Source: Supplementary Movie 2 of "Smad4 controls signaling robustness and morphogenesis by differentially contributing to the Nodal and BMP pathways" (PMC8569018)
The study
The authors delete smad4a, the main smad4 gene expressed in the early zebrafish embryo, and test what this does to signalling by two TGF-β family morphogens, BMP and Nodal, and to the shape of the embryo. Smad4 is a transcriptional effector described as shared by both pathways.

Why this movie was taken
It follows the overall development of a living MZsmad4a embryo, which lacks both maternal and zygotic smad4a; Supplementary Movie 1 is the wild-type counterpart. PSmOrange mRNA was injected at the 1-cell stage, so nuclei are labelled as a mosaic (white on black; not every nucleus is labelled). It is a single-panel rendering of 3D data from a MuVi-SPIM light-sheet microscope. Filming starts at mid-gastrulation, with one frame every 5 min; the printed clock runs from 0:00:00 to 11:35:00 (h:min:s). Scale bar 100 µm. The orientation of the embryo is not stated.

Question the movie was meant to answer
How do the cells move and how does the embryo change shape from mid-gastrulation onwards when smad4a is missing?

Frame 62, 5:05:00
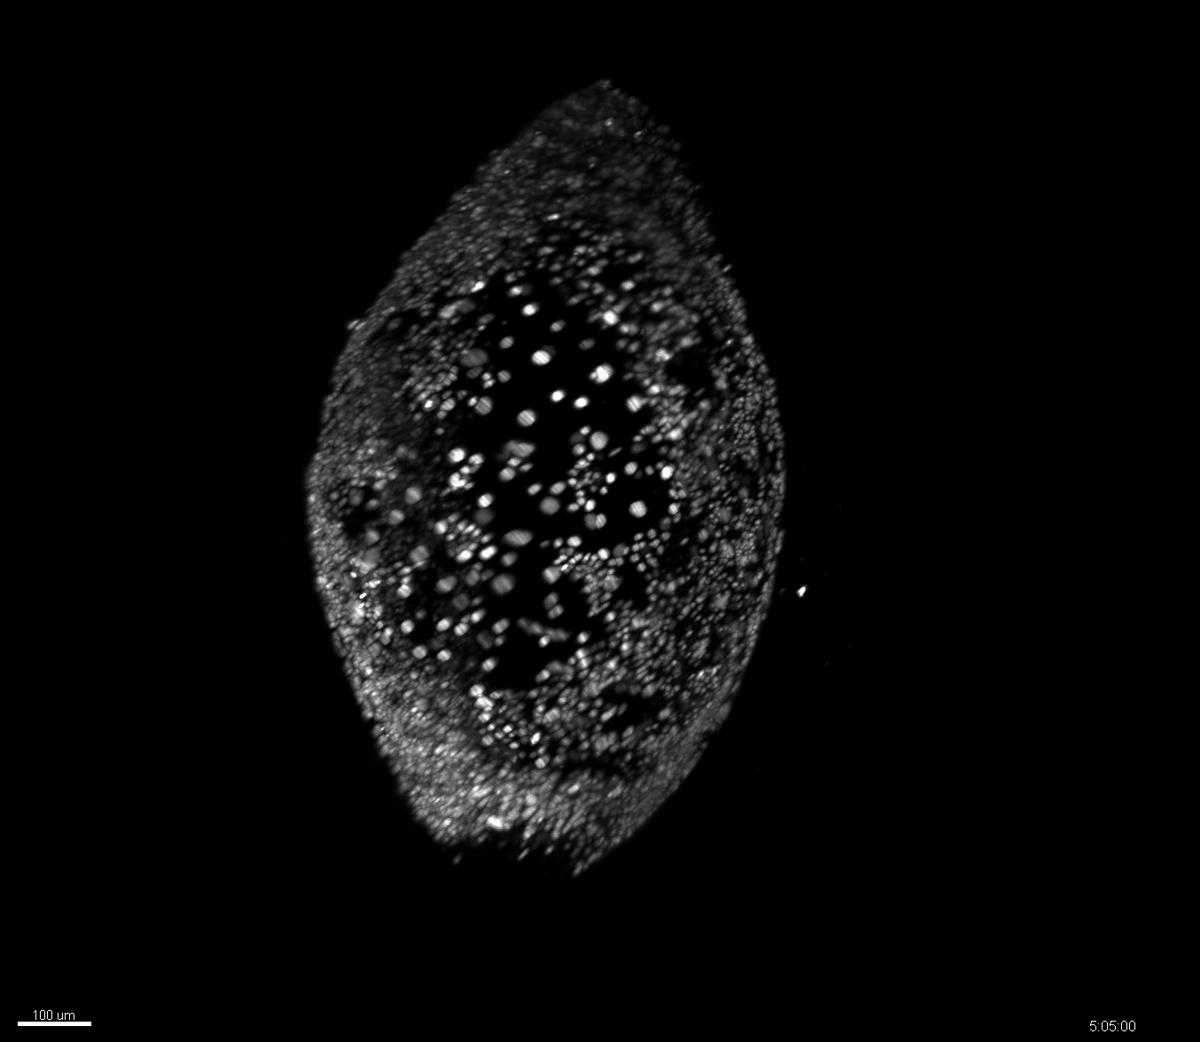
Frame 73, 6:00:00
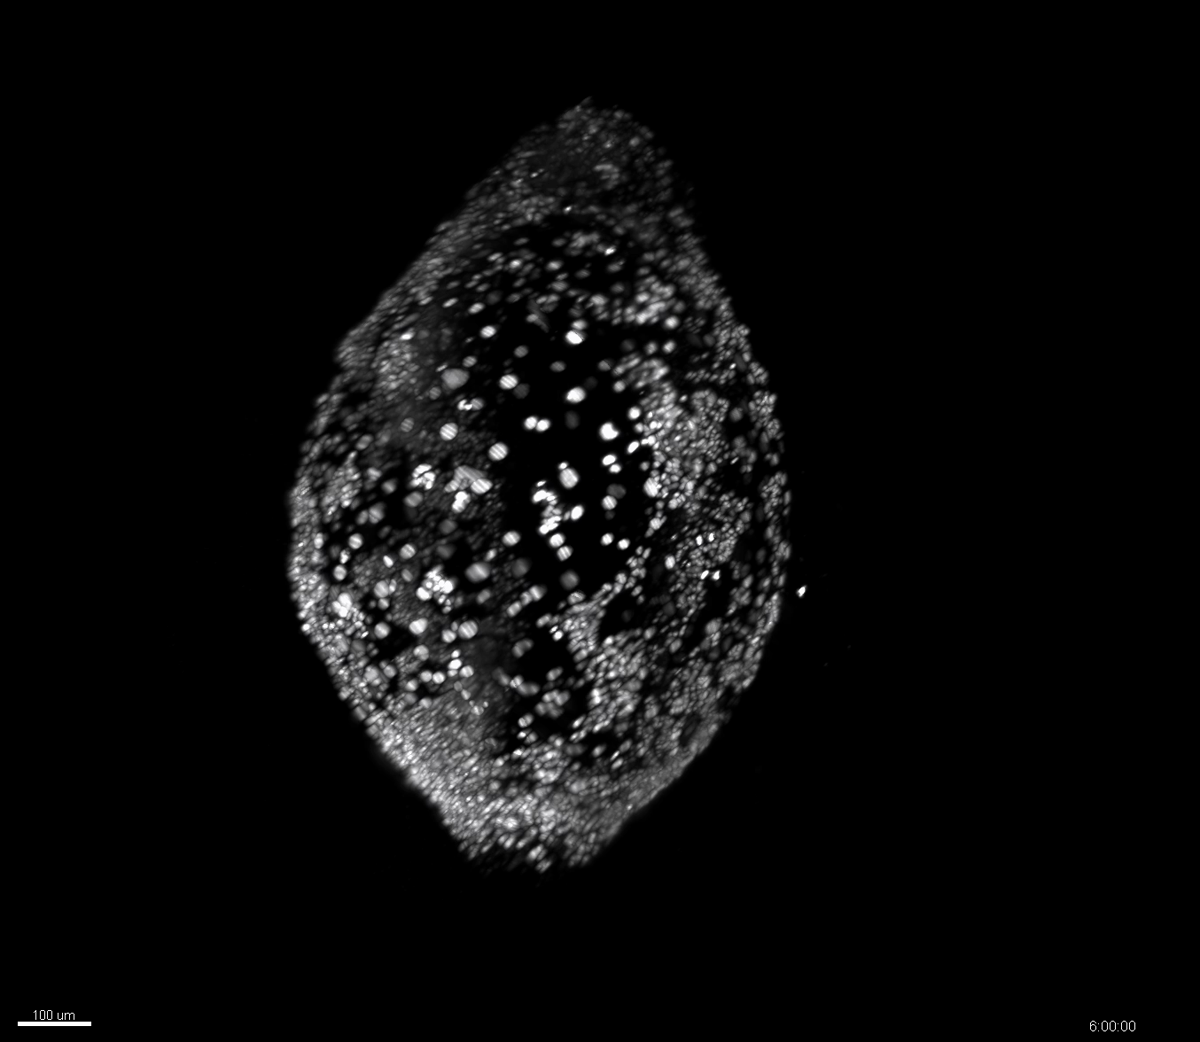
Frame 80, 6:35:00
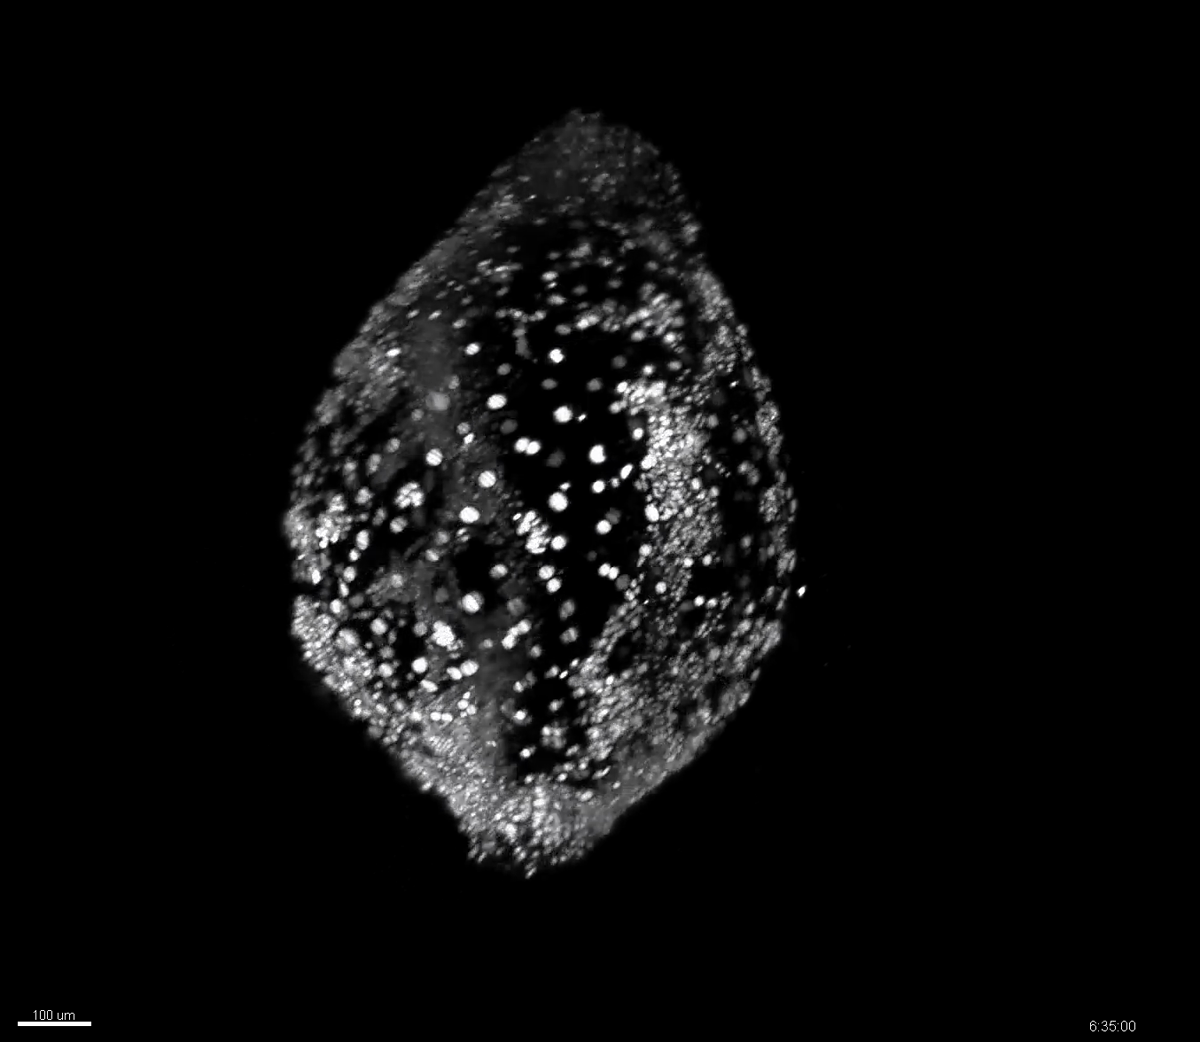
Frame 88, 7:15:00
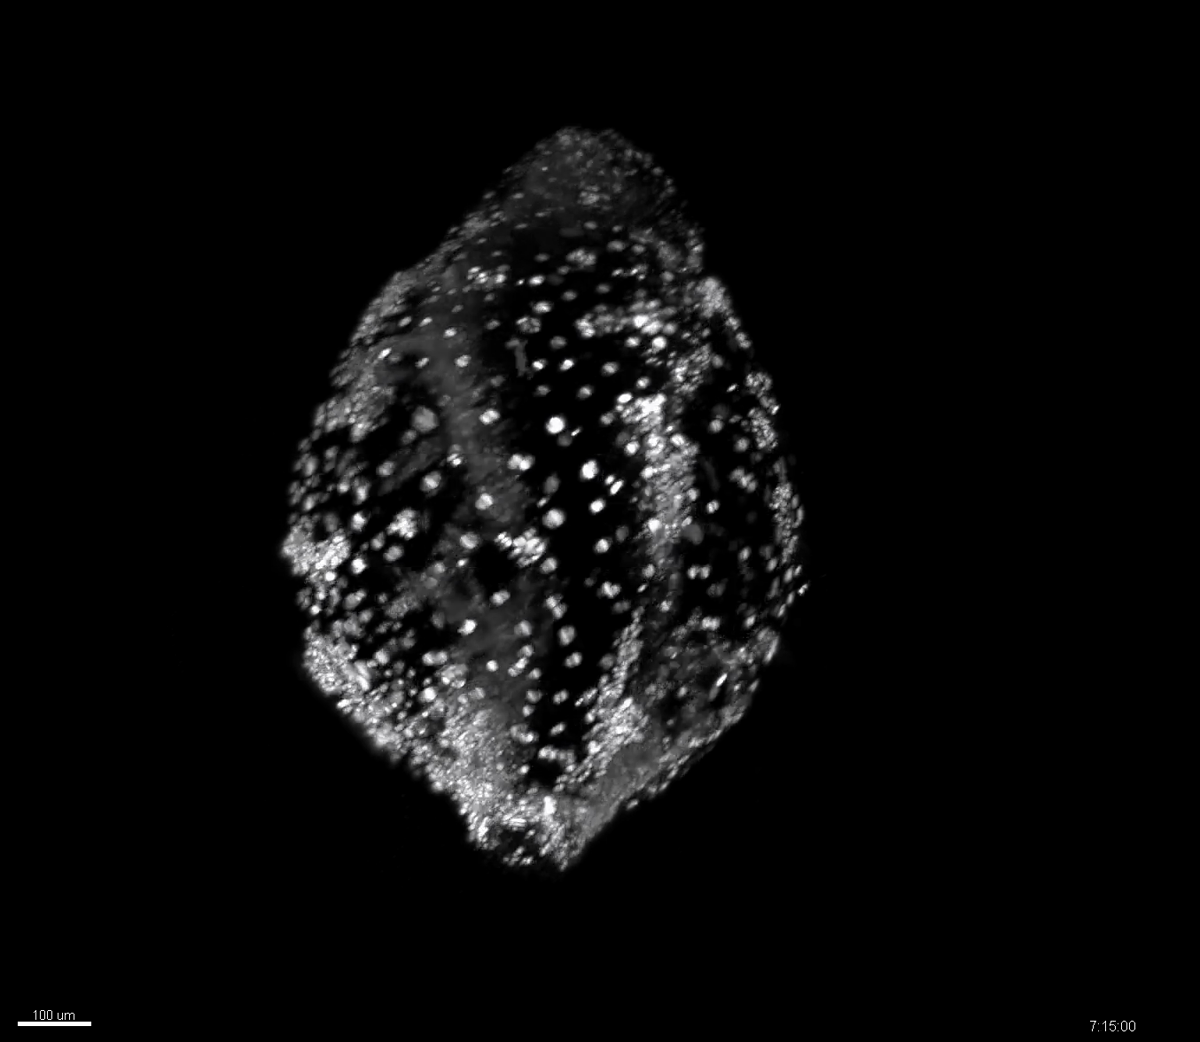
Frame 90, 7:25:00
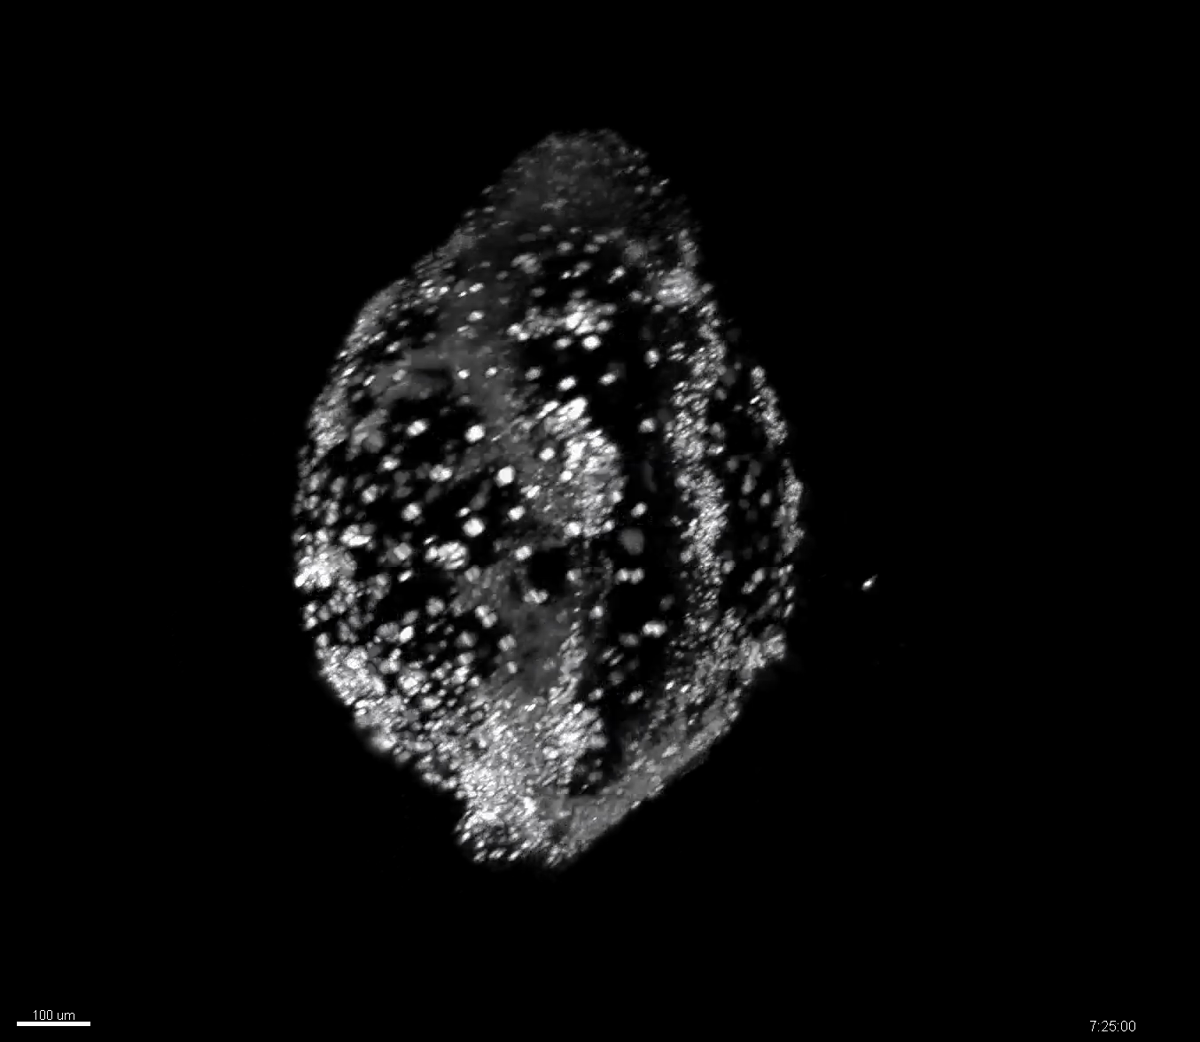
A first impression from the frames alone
The elongated, constricted mutant reverses its shape: the knob sinks back and the embryo returns to a near-sphere. Seen: the embryo reaches about 1,100 µm long by 4:05 and stays there at about 660 µm wide at 5:05, then shortens to about 790 by 750 µm by 11:35. Loss of BMP output explains squeezing and stretching (established for dorsalised embryos), but not a later reversal without bursting. Shortening continues between rolling bursts (8:45-9:05, 9:30-10:20), so rotation about the long axis does not cause it. An ellipsoid estimate gives roughly similar volumes, so massive yolk loss is unlikely. Inference: the constricting belt relaxes, slides off the yolk, or is outweighed by tension in the surface cover; alternatively the pointed end curls or tilts toward us.

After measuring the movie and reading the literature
Stretched mutant fish embryo rounds up without bursting
One filmed zebrafish embryo lacking maternal and zygotic smad4a stretched into a lemon shape at the end of gastrulation and then, over about six hours, became nearly round again with its pointed end flattening onto the yolk and no visible bursting; why it did so is untested.

What is missing comes first: only one live mutant was available, there are no 3D stacks, and nothing reports force. The shape change is measured in 1 of 1 live mutant; its cause is untested.

This embryo has no maternal or zygotic smad4a, and the paper shows that BMP output is lost. Like other strongly dorsalised embryos it stretches at the end of gastrulation: its long axis grows from about 800 to 1,130 µm by 4:05, and its girth narrows to 658 µm. It then reverses. Vertical extent falls from 1,110 µm at 5:05 to 825 µm at 11:35, girth grows to about 778 µm, and aspect ratio drops from 1.69 to 1.09. No volume loss is seen. The largest diagonal, however, stays near 900 µm over the last two hours, so the end of the process is mainly a flattening of the pointed end.

Tilt was the main worry. An outside particle keeps its height, so rolling is about a near-vertical axis. In frames 57-91 front nuclei all move one way, so some tilt or sheet flow is likely, but at most about 24°, while about 56° would be needed. In frames 115-140 the tip moves down 40 px, the zone beneath moves up 10-13 px and the belly lengthens, which tilt cannot do. The same tracker recovers the earlier elongation.

The live wild type lengthens instead. Four of four other, fixed mutants are compact at 24 hpf when the dim yolk is included in the mask; they were not followed through a stretched phase.

My leading explanation is that the tissue encircling the yolk opens on one side and can no longer squeeze. A new timing test was mixed. In favour, the front face begins to empty of nuclei at frames 46-52, together with the girth minimum and length maximum. Against, the empty area stops growing after about frame 70, while most shortening comes later. Opening may start the rounding, but folding of the pointed end or active pull by the surface remain open.

The source text mentions only elongation; Fig. 6a prints the oval, lemon and round stages of this embryo. Supplementary Figs 7 and 8d show compact BMP-inhibited and bmp2b-/- embryos at 24 hpf. Elsewhere, complete BMP loss is described as elongation at 12 hpf and lysis by one day, and in ints6 mutants tissue retracts earlier and rapidly. What remains new is one embryo's measured, slow rounding without visible bursting. It is a modest result.

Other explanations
1. Rigid tilt out of the image plane (about 5% as whole cause; likely a contributor in frames 57-91). For: one-directional belly motion. Against: an ellipsoid of semi-axes 555 and 326 µm needs about 56° to project to 412 µm (my calculation); summed belly motion of about 105-110 px on a radius of about 267 px allows about 24°, worth roughly 60 µm of 285. Tilt cannot widen a round section, and frames 115-140 move in opposite directions.
2. Knob folding or flattening onto the yolk (about 25% as main cause; clearly part of the last 2 h). For: late shortening is in the top 200-300 px, the tip widens to 523 µm, the maximum diagonal hardly changes after frame 118. Against: girth had already risen about 85 µm by frame 86.
3. Active pull by the surface layer or yolk cortex, not belt release (about 15%). Not separable; it would fit rounding that continues after the window stops growing.
4. Light damage, dying tissue or leak (about 10%). Against: no volume drop, and fixed embryos are compact at 24 hpf. Leak of a small amount is not excluded.
5. Threshold, brightness or zoom artefact (under 3%).

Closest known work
Nearest in genotype class: PMC12632381 (opened in part): complete BMP loss (C5) gives "elongation at 12 hours post fertilization and lysis by 1 dpf". Same stretch; differs in ending by lysis.
Nearest in dynamics: PMC3814294 (opened in part): filmed ints6 mutants in which, just before yolk plug closure, the hypoblast rapidly retracts and the embryo lyses or the tissue "dived down into the animal pole of the yolk cell". Differs: earlier, rapid, before closure.
PMC7478894 (opened in part): C5 embryos elongated at 12-14 hpf with somites around the circumference, lysing at 14-16 hpf.
PMC3907431 (opened in part): reviews that in swirl and somitabun the somites constrict the yolk until it bursts. Source of the belt idea; no rounding.
PMC8569018 (source): prints both shapes of this embryo.
PMC6776368, PMC8964609 (opened in part): nothing relevant found. Classic 1996-2000 papers not read.
LEFT AS NEW: a measured time course, in one embryo, of slow rounding without visible bursting, and where on the surface it happens.

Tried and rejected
- A check gave no output and the main-movie table of a check had a mask error (constant 2,482 µm); both discarded, replaced by checks.
- Rigid tilt as the full explanation: rejected.
- Zoom or scene jump: rejected. Repeated frames: none flagged in 60-140.
- Window opening as a driver of the whole course: not supported after frame 70.
- Fixed-embryo roundness at one threshold: rechecked at four; it holds only when the dim yolk is included.
- Wild-type Movie 3 silhouettes mix embryos between columns and show only that the measure can detect long bodies.
- Ten title-and-abstract searches of open papers found no report of stretching followed by intact rounding; absence from these is weak evidence.

